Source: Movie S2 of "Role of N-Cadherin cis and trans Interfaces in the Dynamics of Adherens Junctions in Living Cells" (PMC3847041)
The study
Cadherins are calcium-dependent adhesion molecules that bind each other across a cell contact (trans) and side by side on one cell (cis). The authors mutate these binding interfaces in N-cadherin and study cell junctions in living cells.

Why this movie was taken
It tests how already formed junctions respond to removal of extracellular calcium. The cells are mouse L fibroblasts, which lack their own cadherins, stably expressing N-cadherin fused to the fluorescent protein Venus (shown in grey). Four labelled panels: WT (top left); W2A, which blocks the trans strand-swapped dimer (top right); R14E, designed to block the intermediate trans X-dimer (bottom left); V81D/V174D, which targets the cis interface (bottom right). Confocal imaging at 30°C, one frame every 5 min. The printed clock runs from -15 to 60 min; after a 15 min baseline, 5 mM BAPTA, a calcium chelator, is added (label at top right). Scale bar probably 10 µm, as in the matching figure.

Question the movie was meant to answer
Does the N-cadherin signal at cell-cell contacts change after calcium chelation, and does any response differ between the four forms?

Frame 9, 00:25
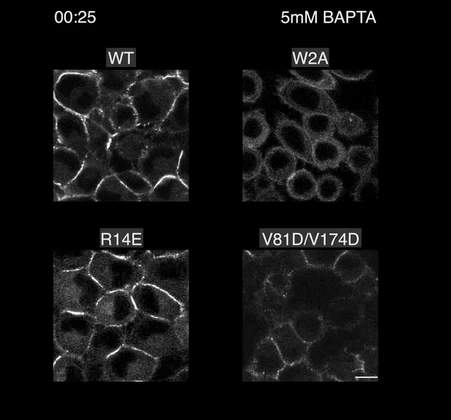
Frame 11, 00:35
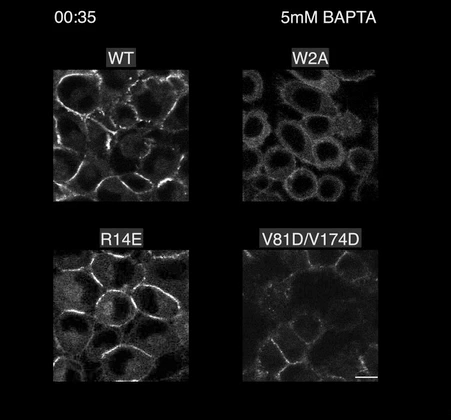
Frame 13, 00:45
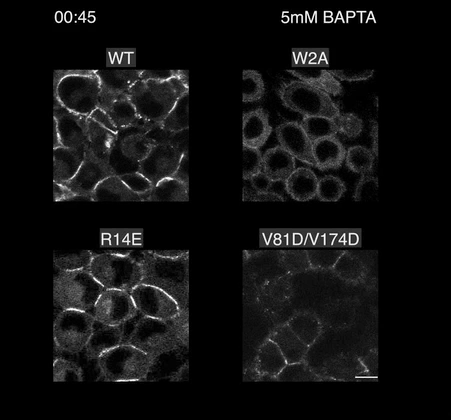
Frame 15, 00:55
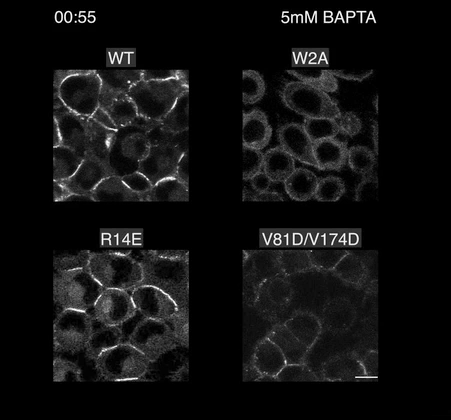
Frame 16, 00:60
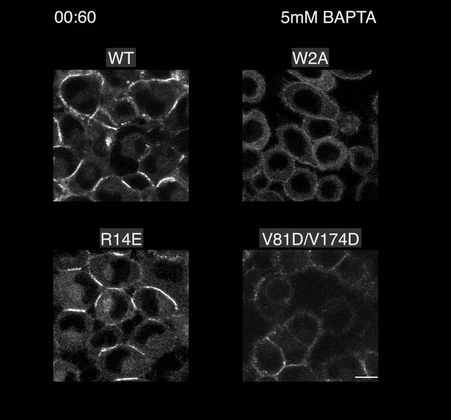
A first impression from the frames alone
A calcium-resistant fraction of junctions lasts to the end of an hour in chelator. Seen: wild-type loss is fast early and then slow, with several outer borders still bright at 00:60. V81D/V174D also stops losing signal after about 00:25, but at a much smaller remnant. Established: solution work on N-cadherin ectodomain fragments has described strand-swapped dimers that become kinetically trapped when calcium is removed. Inference: the plateau may be such trapped dimers on living cells, with cis order deciding how many survive. It would also explain why R14E ends level with wild type, since calcium loss would disable the X-dimer exit in both. Residual calcium or chelator access under tight contacts are alternatives.

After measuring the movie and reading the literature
Some N-cadherin junctions outlast an hour without calcium
In one filmed field, 8 of 23 tracked wild-type cell contacts kept at least 70% of their N-cadherin signal after an hour in a calcium chelator; the paper already plots this levelling-off, and the movie cannot show that trapped molecular pairs cause it.

First, what was not tested: no FRAP, competitor, calcium reporter or second chelator dose exists here, so trapped dimers are neither shown nor excluded.

N-cadherin contacts need calcium, yet some outlast an hour in BAPTA. I tracked border segments in one field per genotype. In wild type, 8 of 23 kept at least 70% of their signal and 7 of 23 fell below 40%. In the cis mutant V81D/V174D, 1 of 17 kept 70% and 10 of 17 fell below 40%. R14E kept 10 of 19, and W2A 1 of 15 or none, depending on search width. Survival is graded rather than all-or-none, and in wild type unrelated to starting brightness.

Wild-type loss is fast and then slow, but it does not stop. After about 25 min, 8 of 23 wild-type, 8 of 17 V81D/V174D and 11 of 19 R14E segments lost more than another tenth. R14E reaches wild type on the panel sum, 0.43 against 0.41, while still falling; on tracked segments it stays higher. Drift, saturation and repeated frames do not explain this.

The W2A collapse fits a need for strand swapping. Two results speak against reading the floor as trapped dimers. W2A also levels off, at about 0.42, when only membrane rings remain, so a floor can be non-adhesive cadherin. And R14E, which lacks the X-dimer exit, keeps falling. Mechanical selection is plausible, because V81D/V174D cells pull apart as their signal goes. Local calcium remains possible.

The source paper already has the core. Fig 5B-C plots the drop and plateau with vehicle controls, Fig S2B fits a floor, and the Discussion proposes a strand-swapped population insensitive to chelation. Trapping by loss of the exit route is not stated. In P-cadherin, the X-dimer mutant exchanges slowly in solution, yet EDTA dissolves wild-type aggregates; in epithelia, blocking microtubules keeps junctions without calcium.

One mismatch remains. Fig 5C puts V81D/V174D level with wild type near 0.88, while in this field its junction signal nearly vanishes. A mean over a per-frame mask gives 0.88 for V81D/V174D and 0.71 for W2A, as in the figure, but 1.01 for wild type and 1.15 for R14E, which are not. The paper's masks shrink with time, so its measure may count survivors. This is inference, matched in two of four, and Methods S1 was not available. The figure covers 52-84 junctions; this is one field.

Verdict: real remnants, already plotted and partly explained by the authors. Border-to-border spread is the only addition; trapping and cis control are untested.

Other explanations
1. Incomplete or local calcium removal. For: patchy loss; BAPTA pipetted into the dish. Against: W2A contacts go by the first BAPTA frame, though W2A is more calcium-sensitive and could fail at a level WT tolerates. About 30% as contributor, not excluded; needs a calcium reporter.
2. Mechanical selection: retracting cells pull some contacts apart and leave others. For: gaps open as V81D/V174D signal goes; WT segment spread 0.29. Against: alone it does not explain W2A. About 60% as contributor; needs a tension test.
3. Non-adhesive cadherin on membranes, or puncta. For: W2A rings hold about 0.42 of a baseline of 103 grey levels (about 43), above the mean V81D/V174D remnant of 0.32 of 91 (about 29), although expression and scaling differ; late WT edges are beaded. Against: the V81D/V174D fork and several WT and R14E survivors are smooth lines between two cells. About 35% as contributor, strongest for V81D/V174D.
4. Bleaching, focus or display. Vehicle controls fall by under 10% (Fig 5B); adjacent borders diverge in the same frames. Below 5% for the main effect.
5. Cis order sets the surviving amount: 1 of 17 against 8 of 23 here, but Fig 5C (52 and 84 junctions) shows the two equal. Expression, spreading and retraction are confounded. About 15%.

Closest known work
Nearest: PMC3847041 (source, opened): plateau in all four forms and a calcium-insensitive strand-swapped population. Left as new: only the border-to-border spread and the small cis-mutant remnant in one field.
PMC5206748 (passages opened): P-cadherin K14E exchanges slowly between monomer and strand-swap dimer without the X-dimer, but 1 mM EDTA dissolves wild-type cell aggregates (60 min incubation). Same exit logic, opposite outcome for aggregates, no junction imaging.
PMC1444913 (passages opened): in calcium-depleted epithelia, nocodazole prevents junction disassembly. Shows persistence can depend on the cytoskeleton; different cells and cadherin, EGTA.
PMC11606943 (passages opened): E-cadherin X-dimer lasts about 50 ms; no adhesion forms without calcium; removal after formation not tested in the passages read.
PMC4728362 (abstract; keyword read gave only references): mobile and immobile E-cadherin populations.
Trapped N-cadherin dimers in solution: recalled lead only; searches 13 and 22 did not find it.

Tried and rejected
My earlier idea that surviving contacts stay at full brightness while others vanish was narrowed: tracked WT segments form a graded spread from 0.09 to 1.04, and constant mean brightness (1.01) is partly built in by the fixed threshold. Integrated top-hat for W2A rejected because rings are counted. Static boxes at panel edges rejected as evidence of recovery: R14E bottom (0.27 then 1.17), WT left border (0.61 then about 1.0). A static WT upper-middle box rose from 0.40 to 0.56 and was not resolved. First panel boundaries were wrong horizontally and corrected in a check. Movie S1 gives no test.

